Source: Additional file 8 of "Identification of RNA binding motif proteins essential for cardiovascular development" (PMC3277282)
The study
The authors test what two zebrafish genes, rbm24a and rbm24b (orthologs of mouse Rbm24, which encodes a protein with an RNA recognition motif), do in heart and blood vessel development. They inject morpholino antisense oligonucleotides against either gene into 1-2 cell embryos and compare these with uninjected embryos at 48, 72 and 96 hours post fertilization (hpf).

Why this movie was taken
It is the uninjected control for the last of the three stages, to set beside movies of rbm24a and rbm24b morpholino-injected embryos of the same age. It shows one live embryo in lateral view at 96 hpf, with no morpholino. The image is greyscale transmitted light in a single panel; there is no fluorescent marker, so dark areas are not a reporter signal. The file has 15 frames and is called a time-lapse digital video. No clock, scale bar or labels are printed, and the frame interval and pixel size are not stated.

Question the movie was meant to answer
What are the shape and beating of the heart, and the state of the circulation, in an uninjected embryo at this stage?

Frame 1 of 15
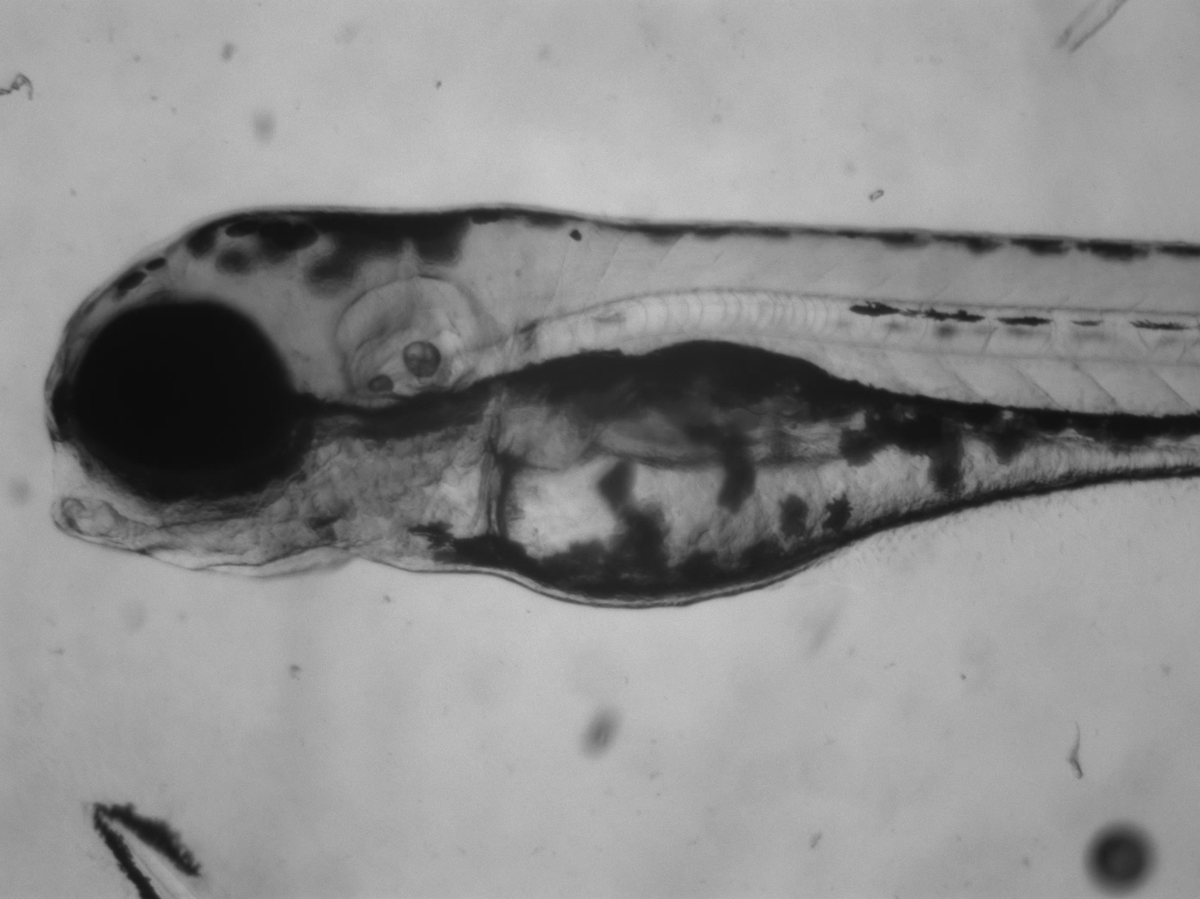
This is a zebrafish larva at 96 hpf, and the system under test is its heart and the vessels it drives. At this age the atrium collects venous blood and the looped ventricle pumps it through the outflow tract and ventral aorta into the gill arches. Blood then reaches the head and, through the dorsal aorta beneath the notochord, the trunk, before returning by the cardinal veins. Other work links Rbm24, an RNA-binding protein, to splicing of sarcomere transcripts, so losing it could weaken cardiac muscle. This uninjected larva sets the normal standard for rbm24a and rbm24b morphants.

The larva looks well developed: its trunk is straight, the lower jaw protrudes, the otic vesicle holds two otoliths, and vacuolated notochord cells and chevron-shaped myotomes are clear. The heart lies ventrally, behind the jaw and in front of the yolk and liver region. Its chambers are hard to separate here, because contrast comes only from melanin and refraction through overlapping tissue. The belly contour beneath it is shallow, without the ballooned pericardium that fluid build-up from a failing heart typically produces. That suggests adequate circulation, but beating and blood flow can only be judged from later frames.

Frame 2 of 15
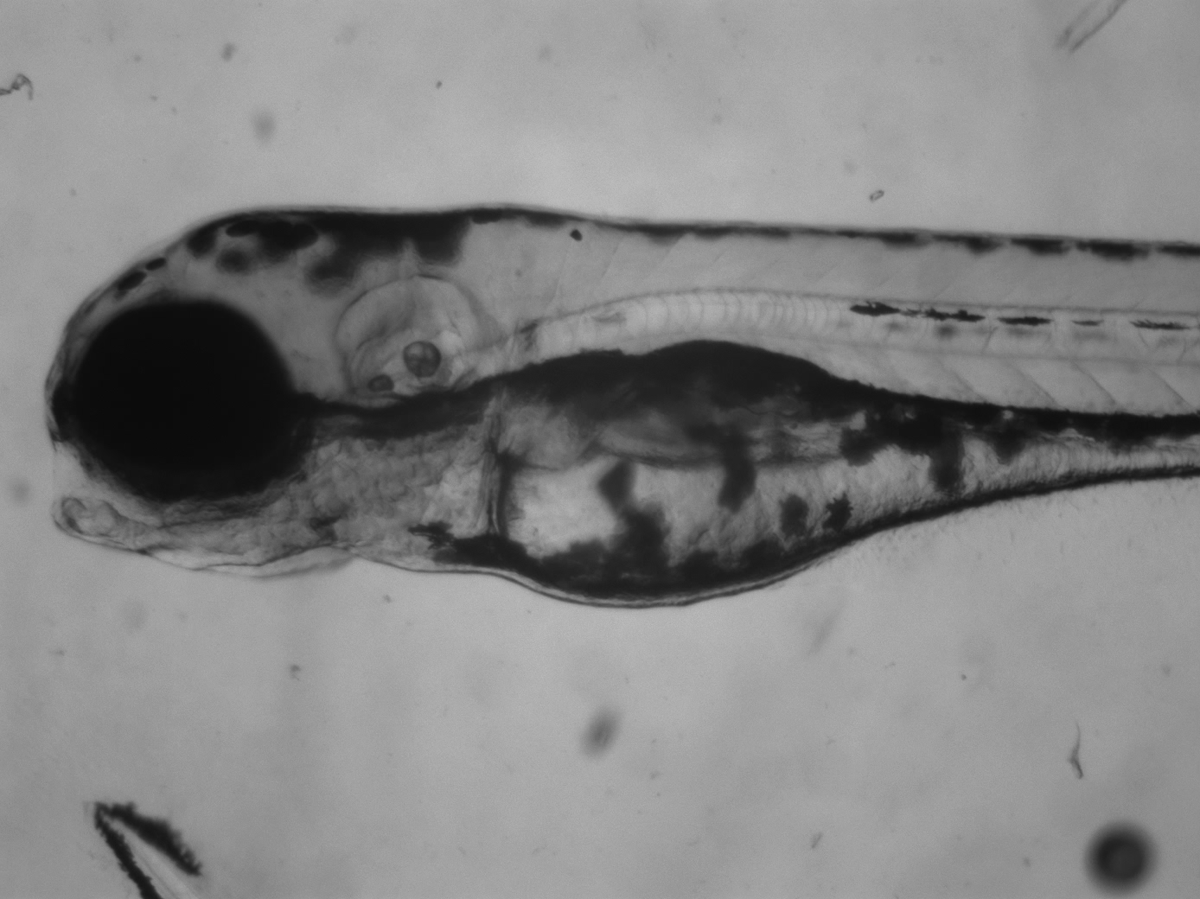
The heart moves and blood flows in the larva's trunk over this first step. Between the back of the jaw and the pectoral girdle, where the heart lies at this age, the pale pocket just in front of the girdle darkens while the tissue below and ahead of it brightens. Such opposite changes fit two neighbouring parts of a beating heart exchanging blood, since red cells absorb light. The rear part may be the atrium and the front part the ventricle, but no chamber wall is clear enough to say which is in systole.

Under the notochord, two bands along the trunk, in the positions of the dorsal aorta and the posterior cardinal vein, change in a fine patchy pattern while the muscle beside them stays constant. That is what passing blood cells produce, so the main trunk circuit is being perfused. The otoliths, jaw tip, notochord and trunk melanophores keep their places, so a body twitch is unlikely. Two frames with no stated interval cannot give a heart rate, and the ventral contour over the heart shows no pericardial swelling.

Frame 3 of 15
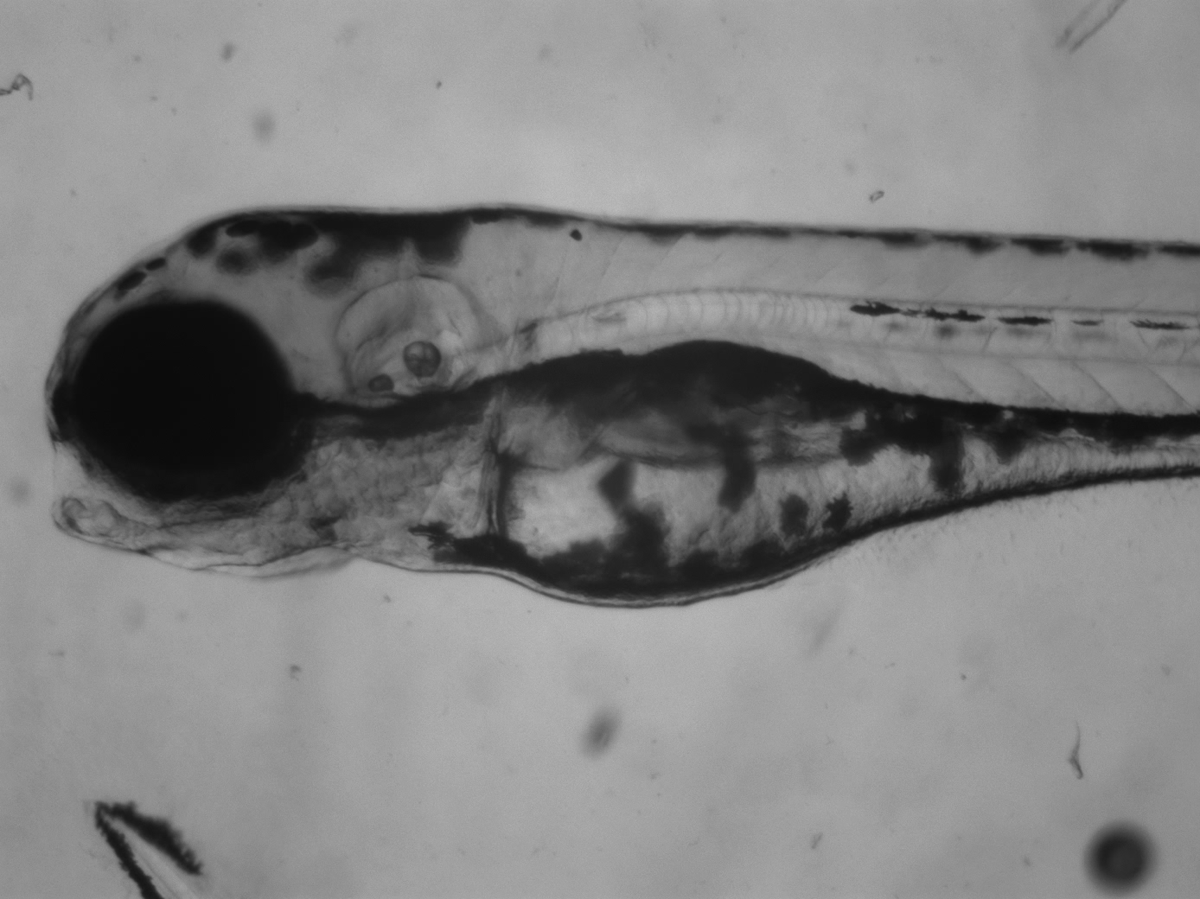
The heart continues the same change, more gently, while blood keeps flowing beneath the notochord. The pocket of tissue in front of the cleithrum, the upright bar of the pectoral girdle, darkens a little more and its pale area becomes wedge-shaped with a rearranged inner texture, as the tissue below and ahead of it brightens slightly. A chamber wall sliding under the overlying gill tissue, or a changing volume of blood, would alter the light this way. Its restriction to the heart's position, with jaw, otoliths, girdle and ventral skin in place, makes cardiac motion the likeliest cause.

The frames do not show directly which chamber is responsible. In the dorsal aorta and posterior cardinal vein the patchy pattern is again replaced by a new one. Individual blood cells cannot be matched from one frame to the next, so flow is evident but its speed and direction are not. The ventral contour stays flat, without pericardial swelling.

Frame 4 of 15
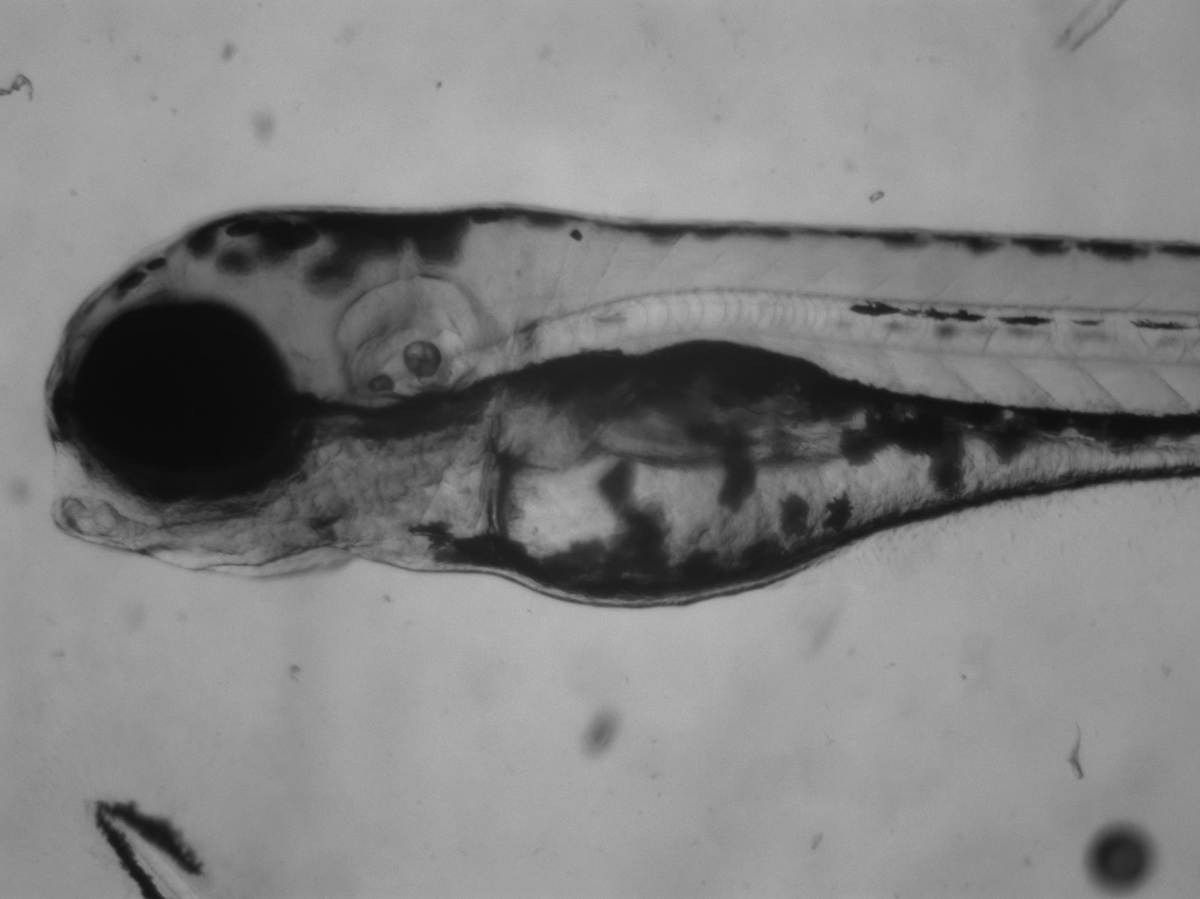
The heart changes least in this step, yet its tissue still alters more than anything around it, as expected of a beating organ caught at similar moments. In front of the pectoral girdle the pale wedge keeps its slanted front edge and overall brightness, but its inner texture is rearranged. The gill and jaw tissue farther forward, under the eye, changes only within ordinary frame-to-frame flicker, so the movement belongs to the heart region rather than to a gill or jaw stroke.

Wall movement and passing red cells could both rearrange the texture, and I cannot separate them or assign the change to atrium or ventricle. Blood cells continue to pass along the dorsal aorta and posterior cardinal vein, whose patchy pattern is new again while the muscle between them is steady. The jaw, otoliths and ventral skin stay in place, arguing against a body twitch. The shallow ventral contour shows no pericardial swelling, and the heart rate remains unreadable without a frame interval.

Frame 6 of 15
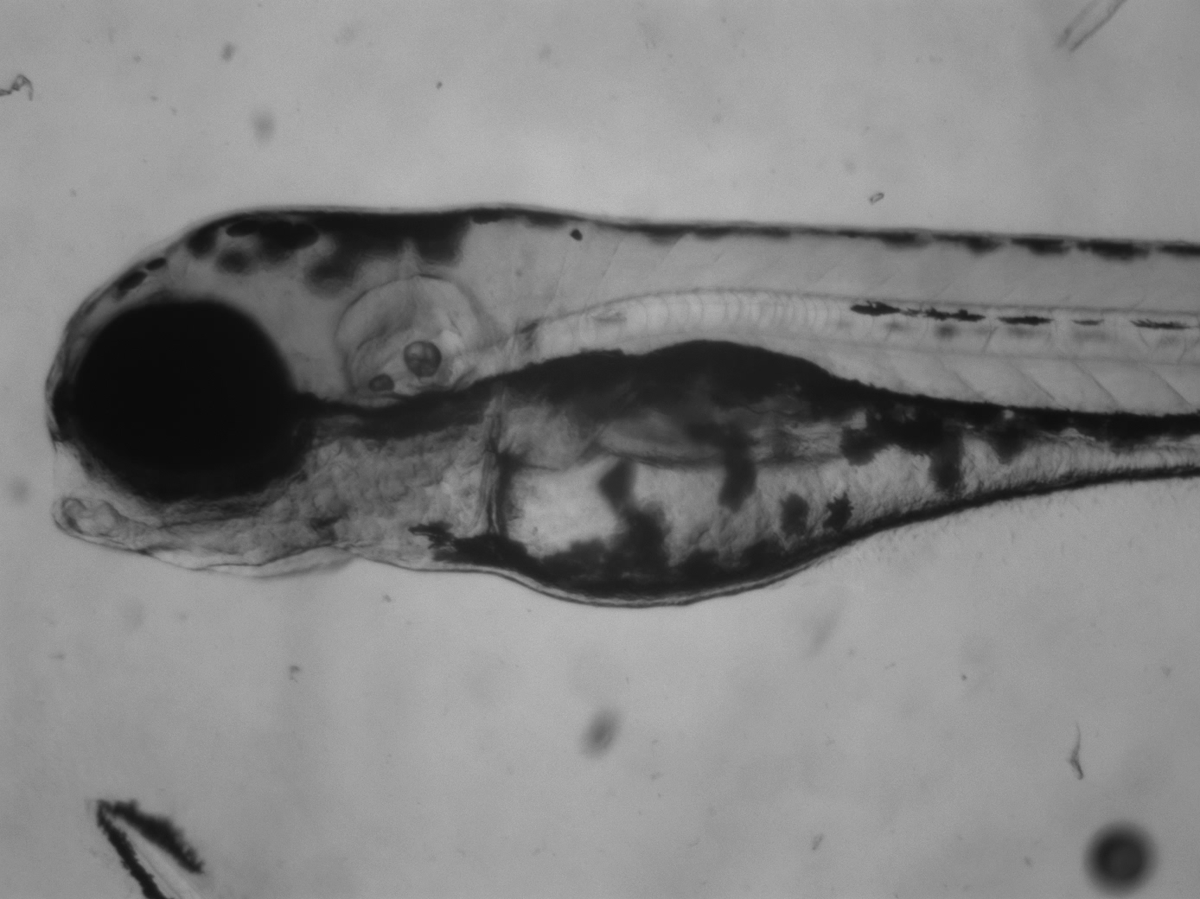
The heart keeps moving and the circulation keeps running through this interval. The pale wedge in front of the pectoral girdle breaks into a finer mottled texture with pale streaks toward the girdle, while the tissue below and ahead of it brightens slightly, in frame 5. The same two neighbouring areas have been changing in opposite directions since the start, which fits blood shifting between two parts of the heart. That is an inference, since no chamber wall can be traced.

The tissue under the eye, including the small dark spot, shows no filling or emptying beyond flicker. In the trunk, the dorsal aorta and posterior cardinal vein again carry a different patchy pattern in each frame, so blood cells are moving in both. The jaw, otoliths, girdle and trunk melanophores stay put, so neither a body twitch nor a jaw stroke explains these changes. The ventral skin lies flat, without pericardial swelling.

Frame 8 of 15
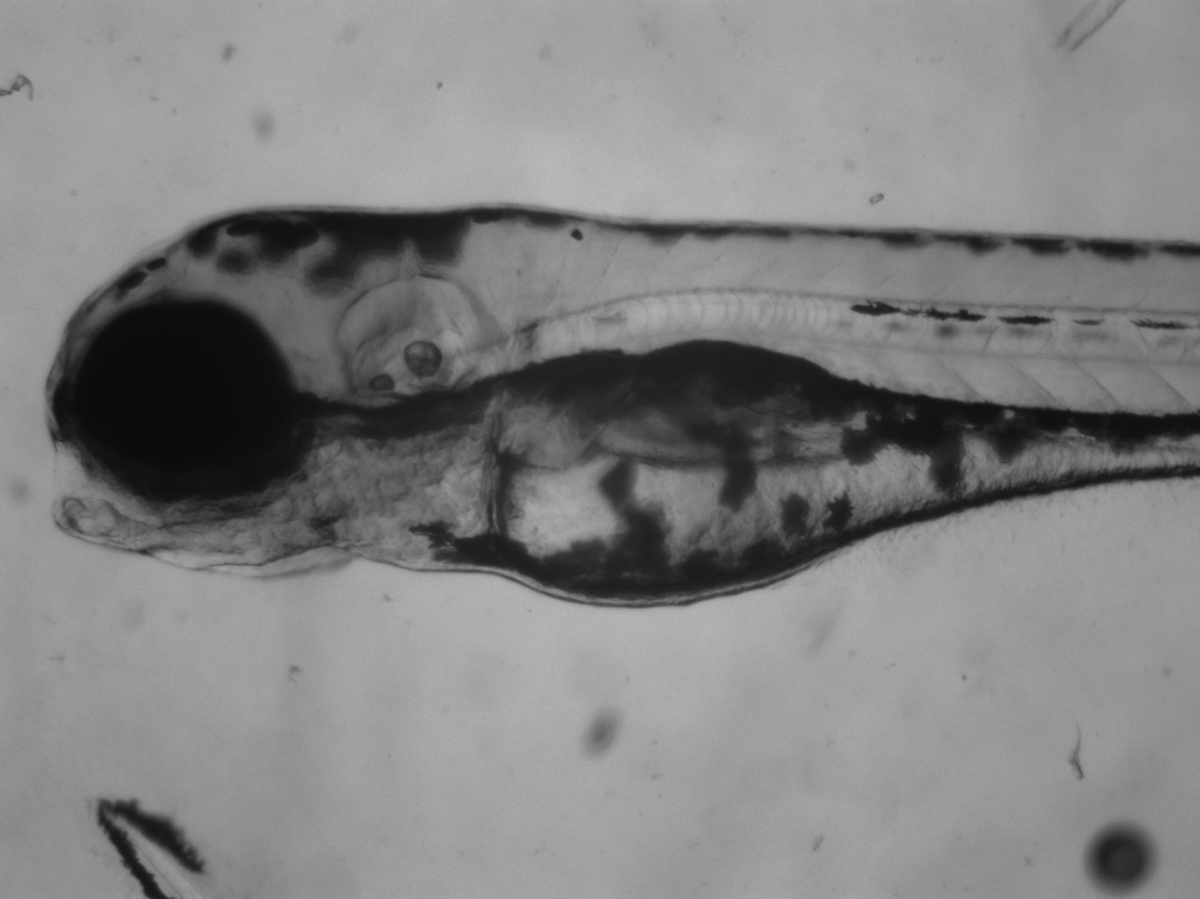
The heart region goes on changing between frames while the rest of the head stays still, so beating is not interrupted. The pocket in front of the pectoral girdle darkens slightly overall and its mottled texture is redrawn in each frame, about twice as strongly as in the gill tissue beside it. In other work, zebrafish hearts beat about two to three times a second (PMC8533103), so an unknown frame interval could skip whole beats. The slow trend in brightness therefore cannot be taken as one beat.

Blood cells continue to pass through the dorsal aorta and posterior cardinal vein, where the pattern changes at every frame. The trunk muscle shows no twitch, since the myotome boundaries and notochord hold position. The gut outline is almost fixed, with no constriction. Slight dimming across the whole image is lighting, not more blood. The ventral contour shows no pericardial swelling.

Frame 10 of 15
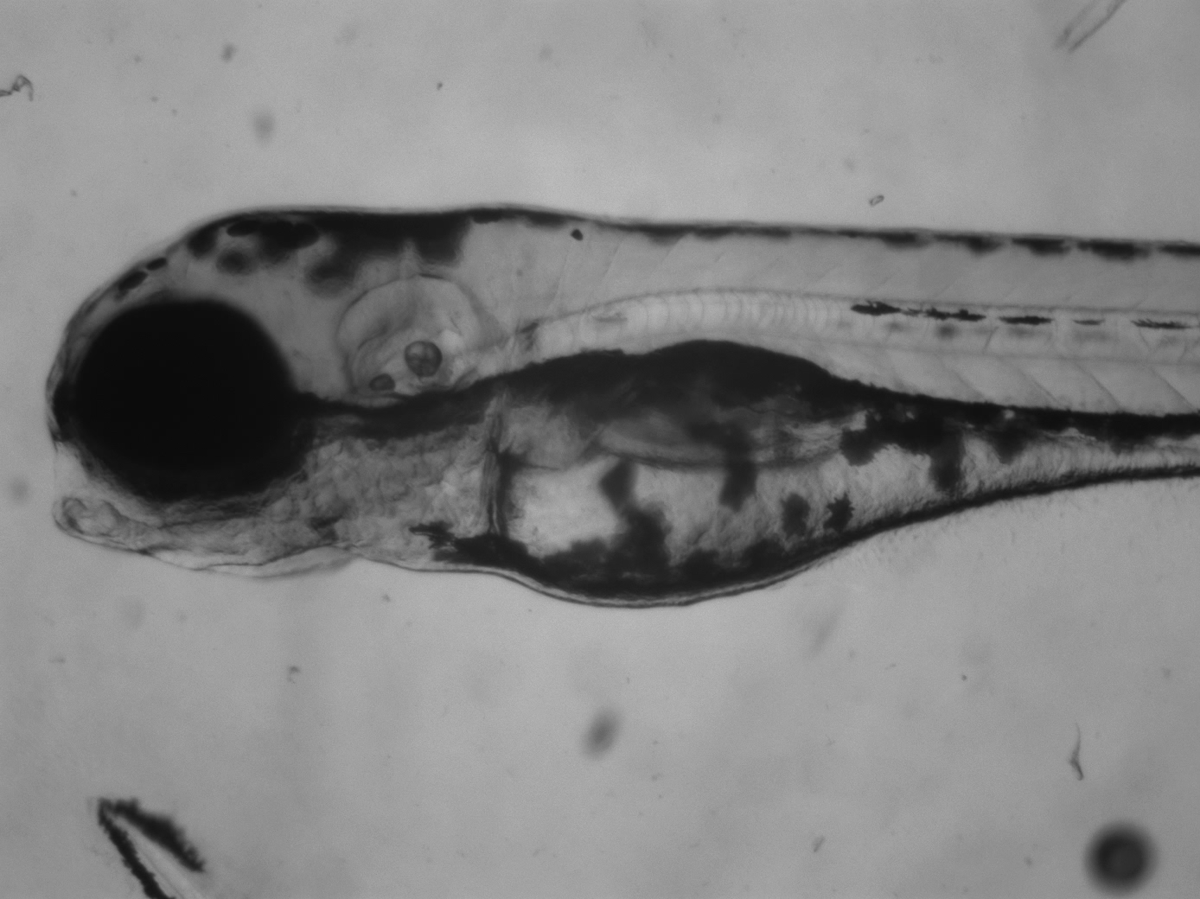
The gut begins to contract in this interval: its lower edge lifts at the rear of the visible segment, just in front of the hind cluster of belly melanophores. The lift appears in frame 9 and spreads slightly forward in frame 10, while the melanophores, myotomes and notochord stay in register. A local indentation of the wall against a fixed background is best explained by smooth muscle in the gut wall, rather than by the trunk muscle or a shift of the larva. The stretch of gut farther forward is at most slightly lower, so there is no matching squeeze there.

In other work, spontaneous contraction waves start at about 3 days, and distinct forward and backward waves are seen from 4 days (PMC7859111), so the timing fits. The heart region continues to rearrange in front of the girdle, and blood cells keep passing along the dorsal aorta and posterior cardinal vein. The shallow ventral contour persists without pericardial swelling.

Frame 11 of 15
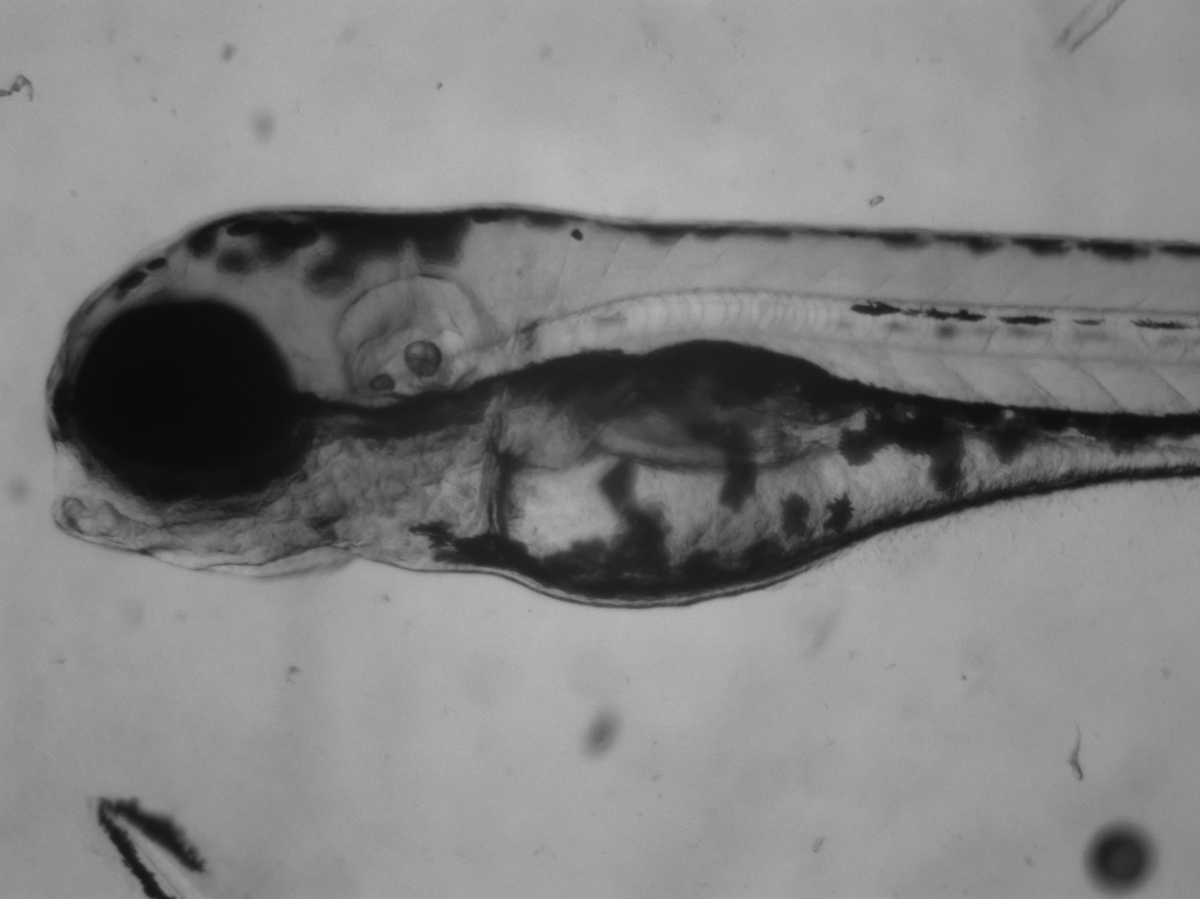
The gut contraction deepens and moves toward the head in this single step. The lower gut edge in front of the hind cluster of melanophores lifts sharply, so the pale interior narrows there, while the edge farther back has already stopped rising. The stretch of gut nearer the head, below and in front of the bar-shaped melanophore, sits slightly lower than before, as if its contents were being pushed forward. Circular smooth muscle squeezing the tube would do this, and the melanophores over the belly, which keep their outlines, rule out a shift of the whole body wall.

The heart region also changes: its mottled texture in front of the girdle is redrawn, and the rear part of the pocket is slightly darker again. Blood cells keep passing in the dorsal aorta and posterior cardinal vein, while the myotomes show no twitch. The ventral contour shows no pericardial swelling.

